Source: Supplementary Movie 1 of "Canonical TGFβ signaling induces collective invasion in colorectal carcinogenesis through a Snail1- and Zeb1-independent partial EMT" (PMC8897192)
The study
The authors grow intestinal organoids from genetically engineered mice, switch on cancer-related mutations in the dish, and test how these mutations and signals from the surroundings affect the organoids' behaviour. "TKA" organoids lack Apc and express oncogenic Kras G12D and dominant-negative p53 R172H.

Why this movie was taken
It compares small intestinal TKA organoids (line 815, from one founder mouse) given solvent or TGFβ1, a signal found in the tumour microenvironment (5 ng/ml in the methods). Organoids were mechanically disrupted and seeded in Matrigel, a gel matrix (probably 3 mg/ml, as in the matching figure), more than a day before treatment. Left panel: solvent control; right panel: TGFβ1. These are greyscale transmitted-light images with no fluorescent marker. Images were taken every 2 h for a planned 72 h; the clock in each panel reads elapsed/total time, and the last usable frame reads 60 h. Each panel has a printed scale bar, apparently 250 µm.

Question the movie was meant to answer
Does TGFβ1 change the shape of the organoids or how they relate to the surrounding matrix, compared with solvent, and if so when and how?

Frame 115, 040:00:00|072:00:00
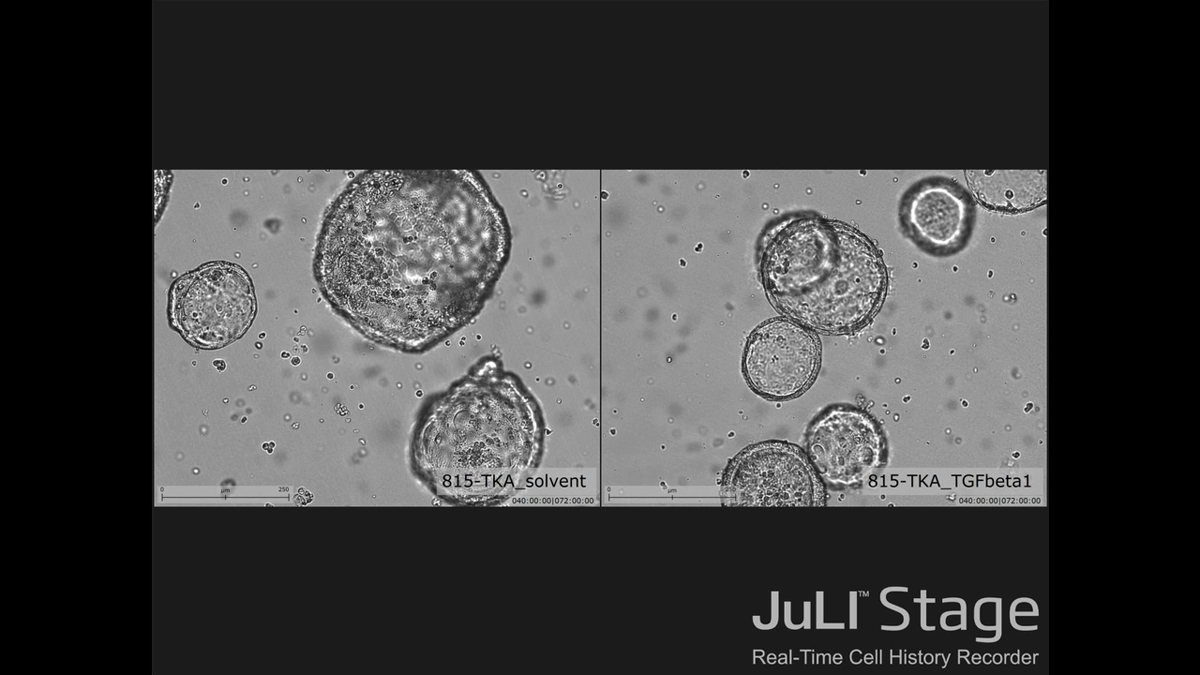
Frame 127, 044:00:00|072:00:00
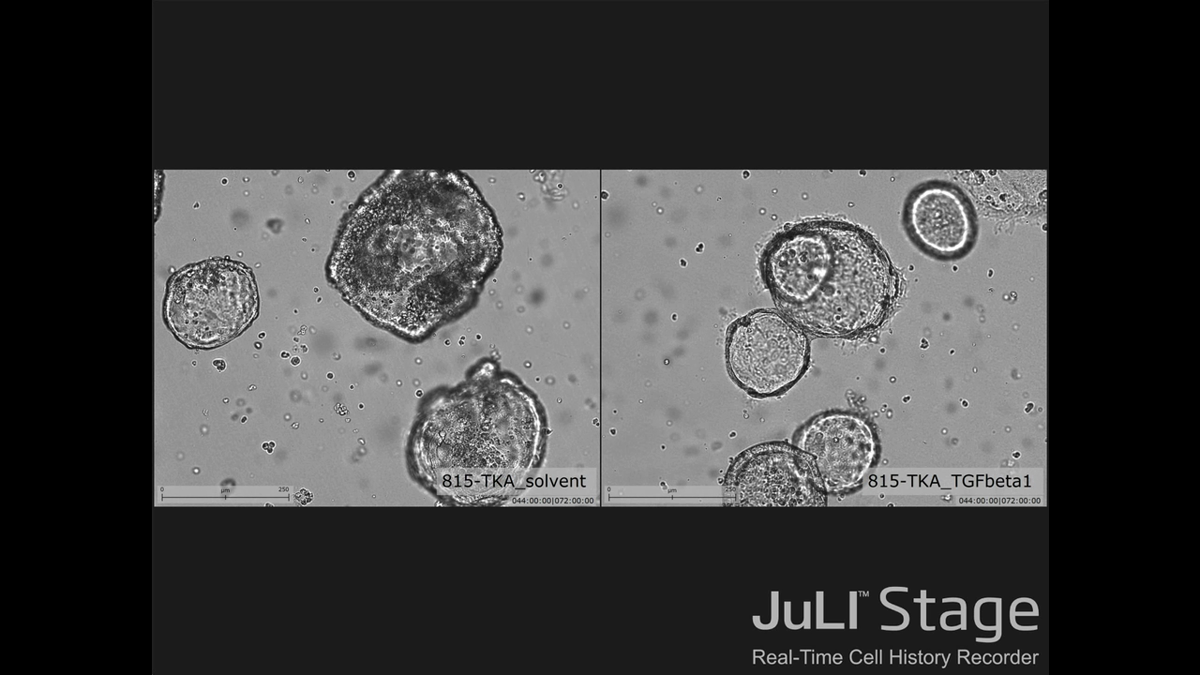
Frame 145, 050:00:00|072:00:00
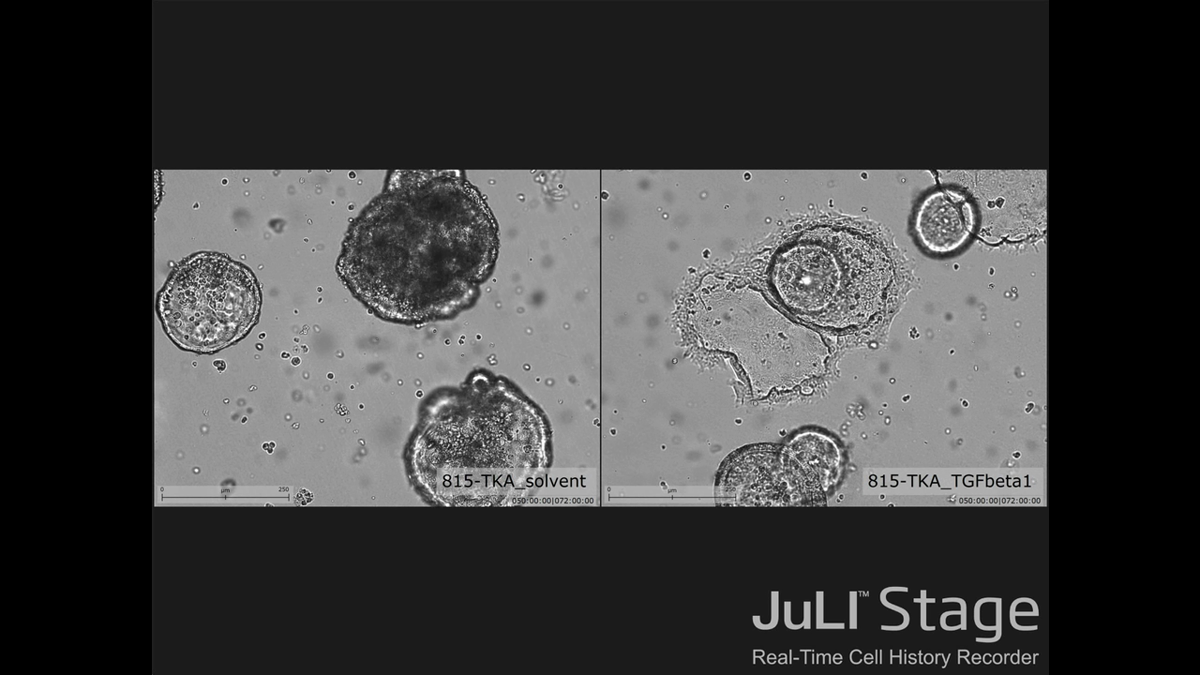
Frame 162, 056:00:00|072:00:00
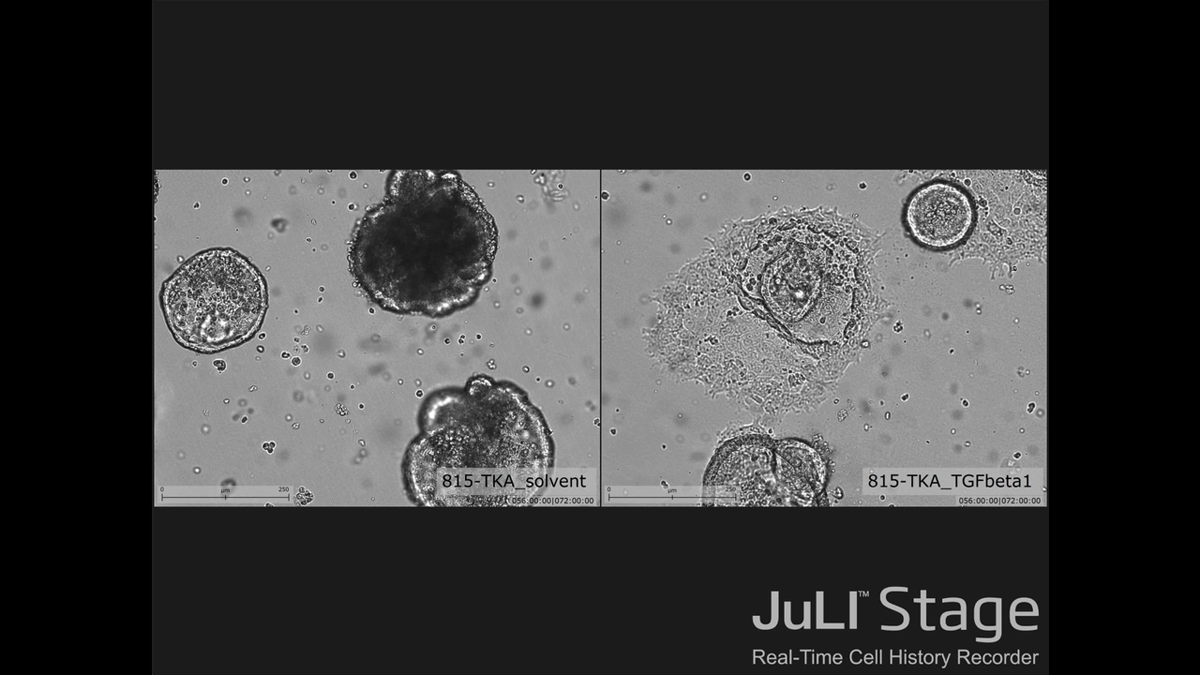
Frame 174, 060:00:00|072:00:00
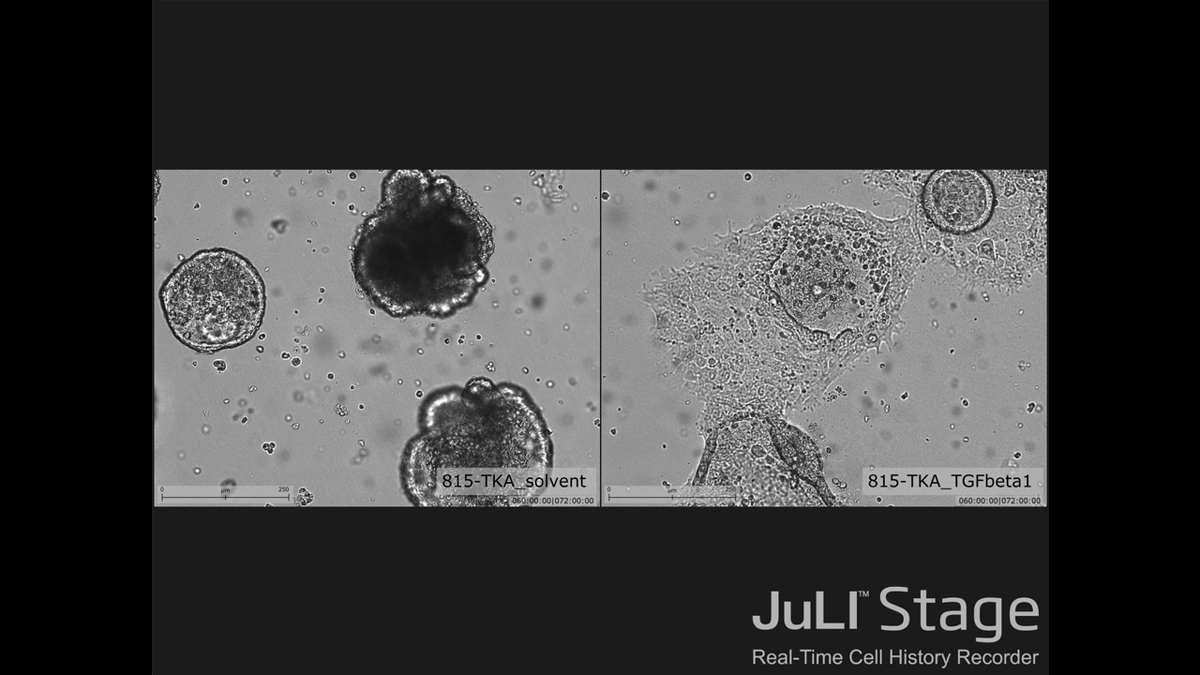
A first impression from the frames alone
Cyst opens through a polygonal stage with concave arcs between a few corners. Seen: the round wall becomes angular at 46 h. By 48-50 h a dark rim runs in inward-curving arcs between a few corners, with a paler spiky zone beyond it, and the rim is gone by 52 h. Known: contractile sheets pinned at discrete adhesions form concave arcs between them. Inference: opening may start at a few strong anchors, with the remaining wall under tension, rather than by uniform softening. The rim and outer fringe may be two layers: folded or retracting wall above and spreading cells below.

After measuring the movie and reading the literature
One cyst turns angular before flattening under TGFβ1
One TGFβ1-treated tumour-like gut organoid becomes angular for about 4-6 hours, with one of its three visible sides drawing inward, before it flattens into a thin spiky sheet; the cause was not tested.

The test that would show tension from anchors cannot be run: the movie has no label and no height information, so the cause of the angular stage is untested. What can be measured speaks partly against the first reader's mechanism.

The shape change is real in one organoid. Of two TGFβ1-treated organoids whose rim could be traced while they opened, one becomes angular and the other, the large cyst, only ragged. None of three solvent organoids opens this way, one traced and two judged by eye. The file repeats two-hourly images, so the event rests on four pictures, 46 to 52 h. The round wall breaks at upper left at 44-46 h, where a spiky zone emerges; a dark rim then joins a few corners with a paler fringe beyond; by 52 h only a sheet remains.

The arcs are weaker than described. The clearest side is still convex at 48 h and straight to faintly concave at 50 h, −0.6±2.1 µm. A 22 µm bay at 50 h comes largely from an advancing lobe. The firmer result is motion: this side moves inward 20-35 µm from 46 to 50 h while its lower corner moves about 5 µm. Yet its upper end moves inward too, and the right side moves outward. Thus one of three sides retreats, with one of two ends stationary. That does not show a wall stretched between two anchors.

The source paper supplies the likeliest explanation. Treated organoids become domes with a lumen on a flat skirt that spreads near the plate. Adhesion markers run along the skirt edge. A supplementary figure shows another organoid line at 72 h with a polygonal base, pointed corners and straight to inward-curved sides. The dark rim is probably the steep foot of such a dome and the fringe its skirt, which fits the reader's two-layer idea. Wall cells flowing into lobes at uneven sites would straighten the foot before the dome flattens. Deflation of the lumen is an untested contributor.

Curvature-dependent crawling and cable formation are known in flat epithelia (PMC4510701; PMC12527913), and solid spheroids flatten with a cap and foot (PMC12442610). What is left as new is a short time course in one organoid. Short-interval confocal imaging with actin and adhesion markers, and a cut between two corners, would decide: tension predicts outward recoil of the corners, deflation does not.

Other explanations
1. Tension between discrete strong anchors. For: 1 nearly stationary corner, inward motion of one side, concave-sided base in Supplementary Fig. 4b. Against: the other end of that side moves inward too, 1 of 3 sides retreats, bow convex at 48 h and near zero at 50 h, and vinculin and fibronectin spikes in the paper are spread along the edge rather than confined to a few corners. Contributing 25%, main cause 10%. Untested.
2. Unequal protrusion alone. For: most of the 22 µm bay comes from the lobe's advance; scalloped edge in Fig. 3a. Against: does not by itself move a wall inward. 20%.
3. Lumen deflation or collapse of the dome. For: rim lost within 2 h; predicts inward motion without anchors. Against: the right side moves outward at the same time. Contributing 35%. Untested, no height data.
4. Contact with the large cyst. The retreating side faces away from it, but the upper-left lobe merges with its sheet. 10%.
5. Optics: loss of focus alone under 10% (rim sharp at 50 h, sheet in focus at 52 h). Stage drift and repeated frames excluded for the main motion.

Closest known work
Nearest: PMC8897192 (source, opened): same organoids, dome plus skirt, angular and concave-sided base outlines in Supplementary Fig. 4b. Left as new: only the short time course in one organoid (round, angular, one side inward, sheet).
PMC4510701 (opened at passages): in flat sheets, lamellipodia favour protruding tips and the actomyosin cable is strongest at concave stretches; gaps, not cysts.
PMC12442610 (opened at passages): solid breast spheroids flatten with cap, foot and peripheral actin bundle; no lumen, no TGFβ1 treatment in the passages read.
PMC12527913 (opened at passages): crawling at convex and purse-string at concave edges; flat epithelia.
PMC12092639 (opened at passages): same organoid system, TGF-β-driven flattening and spreading; no angular stage in the passages read.
PMC4309897 (search opening only): contractile closure over non-adherent areas.

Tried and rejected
Corner-to-fringe correlation: texture threshold (5) was below background SD (5.9), so not claimed. Automatic sheet segmentation merged with the frame; replaced by a hand outline. First polar traces at 40-42 h used a poor centre, and the first solvent trace missed its target; both redone. Concavity at 48 h rejected. 'Wall pinned at both ends' tested and not supported. Searches for cyst opening, concave arcs and wetting gave no description of this intermediate among the results shown.

